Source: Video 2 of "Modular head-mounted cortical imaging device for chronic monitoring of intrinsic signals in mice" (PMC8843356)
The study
The authors build a 0.54-g lens-free imager (CMOS sensor, green and red LEDs, fiber-optic plates) that sits on the intact dura over the hindlimb/forelimb somatosensory cortex of wild-type C57BL/6 mice, and test it in anesthetized and awake animals.

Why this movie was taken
It is a proof-of-principle recording from one awake, unrestrained mouse in a 30 x 30 cm enclosure, with room light off. Single grayscale panel, no dye or fluorescent reporter. Illumination is green (535 nm), absorbed by hemoglobin, so intensity mainly reflects blood content; surface vessels and the tissue between them are in view. The full sensor covers 900 x 1920 µm at 7.5 µm per pixel. The recording described is 1000 frames at 132.82 fps (7.52 s); the playback speed of this file, and whether it is background-subtracted, are not stated. No clock or scale bar is seen.

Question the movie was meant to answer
What can be seen of the surface vessels and their contents while the animal moves, and how steady is the view?

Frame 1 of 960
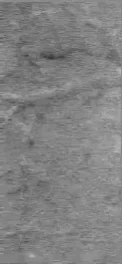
Blood in the pial vessels of an awake mouse's somatosensory cortex, and in the capillary bed beneath, is the source of contrast here. Red cells packed with hemoglobin absorb the 535 nm light, so more blood means a darker signal. Surface arteries feed penetrating arterioles and capillaries, and venules drain back to surface veins. In other work, neural activity in limb cortex dilates arterioles within about a second and raises local blood volume, while heartbeat, breathing and locomotion add their own changes. The recording asks how much of this vessel traffic can be followed as the animal moves, and whether the brain stays still beneath the sensor.

The file subtracts one of its own frames, so dark means more absorption than at that reference moment and pale means less; vessels unchanged from it are invisible. At this moment, one vessel crosses the cortex obliquely as a faint dark band with a paler flank, which slight brain displacement or a change in width could both give. A shorter, much darker segment lies beside it, so this stretch of vessel probably holds more red cells now than at the reference moment. Small dark spots in the tissue may be vessels diving into the cortex or clustered red cells. Artery and vein cannot be told apart, and one frame shows neither flow nor the animal's behaviour.

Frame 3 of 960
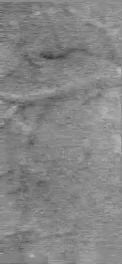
The cortex stays in place beneath the sensor and its vessels keep their course: the oblique vessel, its paler flank and the darker segment beside it lie where they did before. If each movie frame is one camera frame, only about 15 ms have passed, a fraction of an awake mouse's heartbeat (roughly 100 ms) and far too short for arterioles to dilate. Blood could still have moved, since red cells in pial vessels travel at millimetres per second in other work, or tens of micrometres in this time, but no packet of cells can be followed here.

The dark segment now runs more clearly into a thin, curved continuation, so it is probably the most absorbing stretch of a longer vessel. Of the small dark spots, one below the oblique vessel has faded while another persists. The persistent one fits a fixed structure such as a diving vessel better than passing cells; the faded one may be only frame-to-frame noise or compression.

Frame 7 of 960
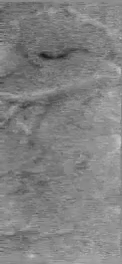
The cortical vessels hold their positions while their contrast strengthens step by step. The short vessel segment darkens and its edges firm up, the lower side of the oblique vessel darkens, and a dark line near the edge of the view, beside a growing pale patch, becomes distinct. A pale arc on the far side of the segment brightens as well, so this is not a uniform rise in blood across the cortex.

If movie frames match camera frames, this took about 30 ms, too fast for arteriolar dilation driven by neural activity. A pressure pulse slightly widening vessels could act that quickly, but darkening and brightening together fit better with the brain shifting slightly against the sensor, perhaps by a fraction of a vessel width, if a reference image was subtracted. Video compression settling after the opening frames could also sharpen these edges. A pulse should reverse within a heartbeat, whereas a sustained shift should last.

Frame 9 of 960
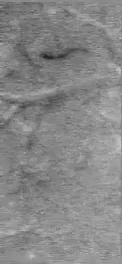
The cortical vessels stay in place and keep the contrast they had just gained, so nothing large has reversed in the blood or in the brain's position. The dark short segment keeps its curved continuation, the dark line near the edge is as strong as before, and the pale patch beside it is only slightly weaker, within the variation between single frames. If movie frames match camera frames, only about 15 ms have passed, too little to separate a sustained brain shift from a passing pulse. The fine tissue texture changes within a single frame, so noise or compression can account for small local fading.

A dark strand beside the short segment is now clearer, as is a spot below the oblique vessel, at the end of a faint downward track. These are probably small branches, perhaps ending where one dives into the cortex, rather than newly filled vessels. Two moments this close together do not show blood movement.

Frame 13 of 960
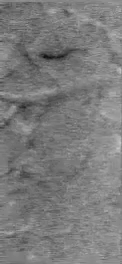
The cortex stays put beneath the sensor, and its surface vessels keep their course while the whole field first pales slightly, then darkens. If movie frames match camera frames, that drop took no more than about 15 ms. More blood in the cortex would absorb more green light, and an arterial pulse wave does arrive quickly. Yet the darkening reaches tissue and vessels almost together, and the previous pale peak came only about six frames earlier, roughly 45 ms. That is about twice as fast as an awake mouse's heartbeat, so changing illumination, sensor contact or video encoding is more likely than a pulse.

The short dark segment, its strand-like neighbour and the lower border of the oblique vessel persist, supporting fixed vessels. A short branch beneath the oblique vessel is probably darker at its junction. The downward track to the spot is fainter, so its reading as a diving branch is less secure. Over these opening frames, contrast along the dark segment's vessel seems to drift from the edge of the view toward the segment at about 2 to 2.5 mm/s, as carried red cells would, but so short a stretch only suggests it.

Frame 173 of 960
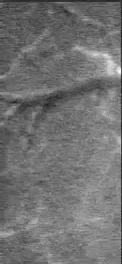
Blood running through the bent surface vessel has slowed almost to a stall, and the vessel has filled with pale content that probably holds few red cells. Small dark and pale packets travel along this vessel from the edge of the view, round its bend, toward the short dark segment. If movie frames match camera frames, they moved at about 2 mm/s at first, 1.6 mm/s by frame 100 and about 0.5 mm/s now. In other work with a similar sensor, such oblique streaks gave 1.4 to 2.8 mm/s (PMC8239232).

The bend has paled steadily over the same second. The short dark segment lies downstream in the same vessel and faded between about frames 60 and 115, so it probably lost red cells as plasma-rich blood replaced them, although flattening of the vessel against the sensor could also pale it. Slowed inflow, pressure from the implant or a narrowing upstream could cause the stall; none is visible.

The oblique vessel has meanwhile become a broad, continuous dark band with clearer branches below, and has little matching pale edge, so more blood or closer contact fits better than a sideways shift alone. The overall darkening is weak evidence for more blood, because the image margin darkened too. The animal's behaviour is not visible.

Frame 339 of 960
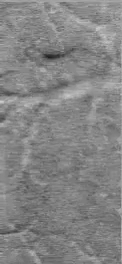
Blood flow in the bent vessel has recovered, sweeping its pale column downstream and refilling the vessel with red cells. The column sat at the bend until about frame 230, then its front ran through the curved continuation into the short segment by about frame 260 at roughly 1.6 mm/s, and its tail followed. A front of darker blood came behind it, and packets now travel at about 2.5 mm/s, so a release of the stalled flow is more likely than a local change in vessel width. Movement cannot be followed past the segment, where the vessel probably dives or leaves the sharp range.

The subtracted reference was taken at about frame 271, while the last of the pale content lay in the segment. The segment therefore looks dark whenever ordinary blood fills it, which explains its return in the same place.

The oblique vessel switched abruptly near frame 297 from a dark band to a mainly pale one with a thin dark border on the side facing the segment. The image margin brightened in the same period, which suggests the brain settled differently against the sensor. The change is mostly one-sided, however, so a smaller blood content or poorer contact contributed as well as any displacement. At the far end, a line that had been pale is now dark.

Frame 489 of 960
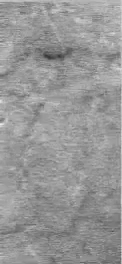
Red cells keep flowing through the bent vessel toward the short dark segment, at roughly 2 mm/s if movie frames match camera frames, so the earlier stall has not returned. One paler packet, probably a brief dip in red-cell number, enters from the edge at about frame 430 and travels downstream over the next 30 frames at about 1.8 mm/s. The short segment stays dark throughout, as expected while ordinary blood fills it.

The oblique vessel and its branches spent most of this stretch as pale bands with only a thin dark border. That one-sided paling fits less blood, or poorer contact with the sensor, better than sideways displacement alone. The oblique band then weakens over about 30 ms and has almost merged with the tissue, while the upper part of one branch has turned from pale to dark. This is too fast for neurally driven dilation, and vessel contrast also varies between neighbouring frames, so a small movement of the brain or a brief dip is likely.

The branches looked different a heartbeat-length earlier, so a regular pulse alone does not explain the change. Artery and vein are not identified by these changes, and the animal's behaviour is not visible.

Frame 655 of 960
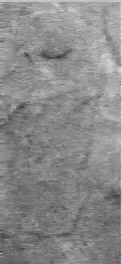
Flow through the bent vessel beside the short dark segment is brisk, and separate packets of darker and paler blood run from the edge of the view through the segment at about 2.5 mm/s if movie frames match camera frames. Two smaller vessels also carry readable streaks: the strand next to the segment, at about 2 mm/s, and a branch on the other side of the oblique vessel, at about 3 mm/s. Both run toward the oblique vessel. Converging branches suggest that it is a collecting vein, though its own flow is not resolved.

The cortex probably shifted slightly near frame 549. The oblique vessel's change there has nearly balanced dark and pale edges, as a small displacement would give, and its broad pale band has gone, leaving dark fragments. At the far end, the dark line has moved away from the segment by about three pixels, nominally 20 µm, although subtracting the reference can exaggerate that distance. The line is also darker and now traceable round its corner, so more blood or closer contact may be added to the shift.

The flowing vessel's course stays within about 10 µm. A dark spot at the start of the strand strengthens late, possibly clustered red cells or a small vessel. Behaviour cannot be read.

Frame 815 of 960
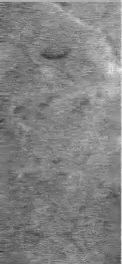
Blood in the vessel holding the short dark segment still flows at about 2.5 mm/s if movie frames match camera frames, but its red-cell content is uneven. Near frame 660 a pale packet enters from the edge, and it crosses the visible course in about 30 frames, or a quarter of a second. The short segment almost fades as it passes, at about frame 683, and darkens again from its upstream end. This supports moving blood with fewer red cells, rather than a shift of the brain, as the cause of this brief paling.

The bend of this vessel then pales again toward the end of the stretch, joined by a long pale band along a neighbouring vessel with a dark line on its outer side. The paired edges favour slight displacement for the band. The paling at the bend could also mean that red cells are thinning out there.

The vessel at the far end loses a little over a third of its contrast by about frame 700 and stays near that level, with brief flicker, so it weakened without losing its blood. The spot beside the short segment returns at the same place, favouring a small fixed vessel over a passing cluster of cells. The oblique vessel remains mostly faint or fragmentary.

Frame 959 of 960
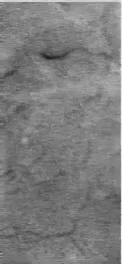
Blood flow in the bent vessel has slowed and recovered a second time, and the short dark segment again reads as part of a longer, red-cell-filled vessel. The bend stayed very pale until about frame 860 while packets crept at about 1.3 mm/s, if movie frames match camera frames. The pale content then moved downstream, and the short segment faded to about half its darkness near frame 885. Darker blood followed from the edge, and streaks run at about 2.2 mm/s by the end. The repeat of paling, passage through the segment and refilling supports blood with few red cells being carried along, although what slows the flow is not visible.

The oblique vessel gained a pale border on the side facing the segment and a darker one opposite near frame 827, then partly lost them. Such paired edges favour a small shift of the cortex that partly reversed. The bent vessel at the far end is a steady dark line with a branch at its corner and little pale partner, so more blood or closer contact fits it better.

Across the recording, the flowing vessel keeps its course to within about 10 µm, so gross position is steady and the blood inside can be followed. Vessel type and behaviour remain unidentified.

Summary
Surface vessels supply and drain the cortex, and hemoglobin makes their blood absorb green light. The file subtracts its own frame near 271, so dark and pale mean more or less absorption than at that moment. Times assume movie frames match camera frames, and sizes assume 7.5 µm per pixel.

One bent vessel shows its blood moving. Darker and paler packets travel from the edge of the view, round a bend, to the short dark segment. They moved at about 2 mm/s at the start and slowed to about 0.5 mm/s by frames 173 to 229 (1.3 to 1.7 s). Meanwhile the bend turned pale and the segment faded, probably because few red cells remained. Near frame 230 the pale column began to run downstream, and darker blood refilled the vessel by about frame 285 (2.1 s). Flow then held at about 2 to 2.5 mm/s, with a pale packet crossing the segment near frame 683 (5.1 s). It slowed to about 1.3 mm/s near frames 817 to 859, and recovered to about 2.2 mm/s by the end.

Other vessels changed contrast abruptly near frames 297, 549 and 827 (2.2, 4.1 and 6.2 s). The later two fit small shifts of the cortex. The first was mostly one-sided, so blood content or sensor contact also changed.

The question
The movie answers much of this. Surface vessels and branches can be seen (frames 9, 173 and 959), and in some the contents can be followed as streaks, giving flow direction and approximate speed. The strand beside the segment and a branch on the other side both flow toward the oblique vessel, at about 2 and 2.5 to 3 mm/s, which suggests a collecting vein. A similar sensor gave 1.4 to 2.8 mm/s in other work (PMC8239232). Single red cells are not resolved, artery and vein are not proven, and the animal's movement is unseen.

The view is steady in gross position: the flowing vessel's course stays within about 10 µm. Fine stability is poorer, with the three abrupt switches and a rapid brightness flicker. The flicker has a part near ten per second, close to an awake mouse's heart rate, and a faster part that is not. Vessels and tissue share both, and the image margin also changes, so overall brightness cannot be read as blood volume.

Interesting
First, flow in one vessel nearly stalls, fills with pale content and then clears, and a milder version recurs near frame 815. A passing squeeze from the implant, a narrowing upstream or a posture change could do this. I have moderate confidence that blood with few red cells is carried along, and low confidence in any cause. Labelled plasma and red cells, with synchronized video and sensor pressure, would test it.

Second, the vessel could be a dural one rather than pial, since the sensor lies on the dura; in other work, meningeal vessels lose hemoglobin early when mice start to move (PMC11931294). Its steady course while cortical vessels change would fit, but the shifts are small. Confidence is low. Depth-resolved imaging of the same vessel would decide.

Third, the oblique vessel lost absorption near frame 297 as the far vessel gained it. Tilting of the brain against the sensor could do both, and so could real blood redistribution; I slightly favour tilt, because the image margin changed too. Raw frames without subtraction, red-light imaging and accelerometry would separate these.

